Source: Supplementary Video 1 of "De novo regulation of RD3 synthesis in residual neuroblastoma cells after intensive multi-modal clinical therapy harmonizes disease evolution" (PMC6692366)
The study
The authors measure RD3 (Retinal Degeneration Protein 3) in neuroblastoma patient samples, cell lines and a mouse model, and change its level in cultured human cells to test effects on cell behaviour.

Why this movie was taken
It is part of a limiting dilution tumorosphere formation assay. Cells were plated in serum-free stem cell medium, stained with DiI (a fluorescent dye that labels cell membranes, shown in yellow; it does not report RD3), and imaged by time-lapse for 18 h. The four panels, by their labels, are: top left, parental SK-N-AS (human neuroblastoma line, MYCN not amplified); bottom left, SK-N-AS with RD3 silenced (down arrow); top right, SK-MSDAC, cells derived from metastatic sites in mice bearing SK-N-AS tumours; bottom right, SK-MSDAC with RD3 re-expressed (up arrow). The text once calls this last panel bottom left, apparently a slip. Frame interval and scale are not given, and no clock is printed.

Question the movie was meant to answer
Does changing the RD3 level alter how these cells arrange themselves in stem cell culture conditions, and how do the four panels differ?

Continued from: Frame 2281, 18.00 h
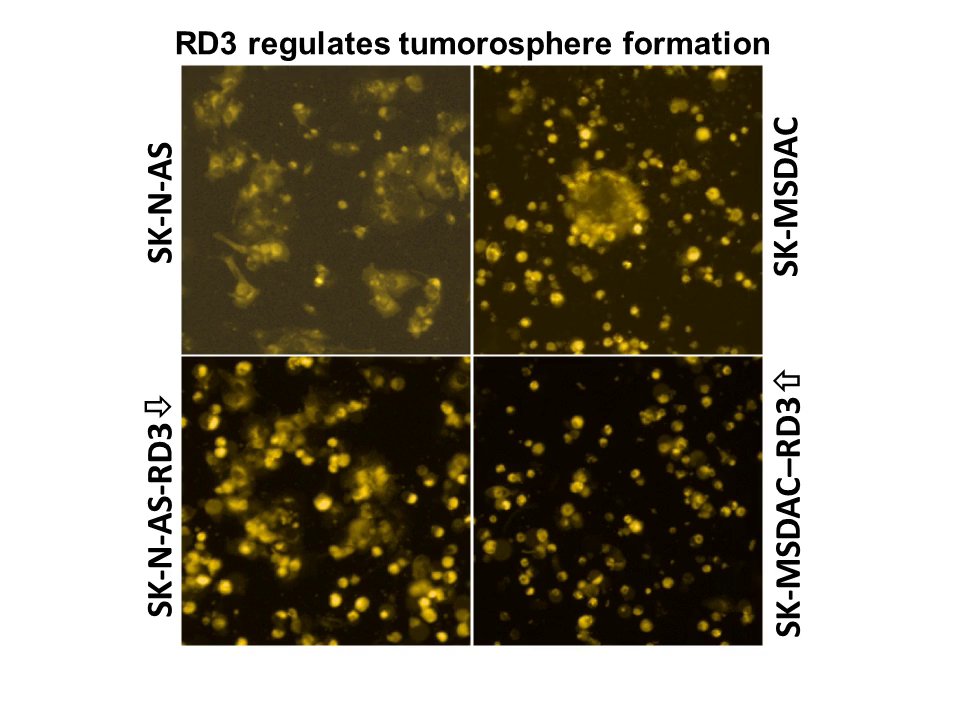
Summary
Neuroblastoma cells in serum-free medium balance adhesion to each other, grip on the dish and cortical tension, and the winner sets their architecture. The panels play in turn, so the labels give movie position, not age. Each panel holds about 57 images. The same group's earlier assay imaged every 20 min for 18 h (PMC4742193), so each culture's stretch of about 4.5 labelled hours probably spans its full 18 h.

RD3-silenced SK-N-AS cells act first (0 to about 4.5 h). Some spread thin sheets, then crowded cells gather into irregular clumps and chains that tighten, loosen and exchange contacts, while many stay single. RD3-re-expressing SK-MSDAC cells follow (about 4.6 to 9 h): their number and spacing hardly change and most stay single and round, though a few crawl, join or flatten. Parental SK-N-AS cells (about 9 to 13.5 h) flatten, merge and spread into thin, open colonies that cells leave and rejoin. SK-MSDAC cells come last (about 13.6 to 18 h), keeping a sphere present from the start. It hardly grows, but creeps more than one cell diameter toward its neighbours while its cells rearrange.

Movement, adhesion and spreading explain most of this; division and death cannot be scored.

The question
The movie answers partly. The four populations clearly differ in arrangement: compare 0.00 with 4.62 h for RD3-silenced cells (loose clumps at several depths), 4.62 with 8.96 h for RD3-re-expressing cells (dispersed throughout), 8.96 with 13.66 h for parental cells (flat colonies), and 13.66 with 18.00 h for SK-MSDAC (persistent sphere). This agrees with low RD3 favouring cohesion over spreading, and with restored RD3 opposing sphere formation. In another neuroblastoma line, SH-SY5Y, parental cells likewise spread as a monolayer, silencing RD3 gave organized spheres without spreading, and re-expression in metastatic derivatives abolished spheres (PMC4742193). Here silencing gives only looser clumps, with some spreading, so it matches that result only in part. The movie does not prove that RD3 causes the differences. There is one field per condition, starting densities differ, and the only large sphere predates filming. Eighteen hours cannot show clonal sphere growth, and aggregation is a known confounder of sphere assays (PMC7865010).

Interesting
First, parental cells settle into flat colonies, whereas RD3-silenced cells spread only locally before pulling back into clumps. RD3 loss might weaken integrin-based grip or strengthen cell-cell adhesion. The difference is clear, but the cause is uncertain because crowding differs. Matched densities, non-adhesive dishes, integrin or cadherin blocking and RD3 rescue would test it.

Second, some parental cells bear long, slender processes late in their sequence (13.66 h). One contains a cell stretched out of its clump; the other, club-ended, projects within about three images, roughly an hour. Stretched, migrating cells are a simpler reading than neurites, but partial neuronal differentiation is not excluded. Staining for βIII-tubulin and neurofilament, plus higher-magnification tracking, would distinguish them.

Third, the SK-MSDAC sphere's centre dims, refills and dims again while neighbouring cells stay about equally sharp (13.66 to 18.00 h), and the sphere moves as one body with a lasting process at its edge. This suggests a motile, internally mobile aggregate that can reach single cells rather than one with a steadily dying core. I am confident of the motion and less so of the interior. Confocal stacks with nuclear and viability dyes, and mixed-label cells to detect recruitment, would test this.

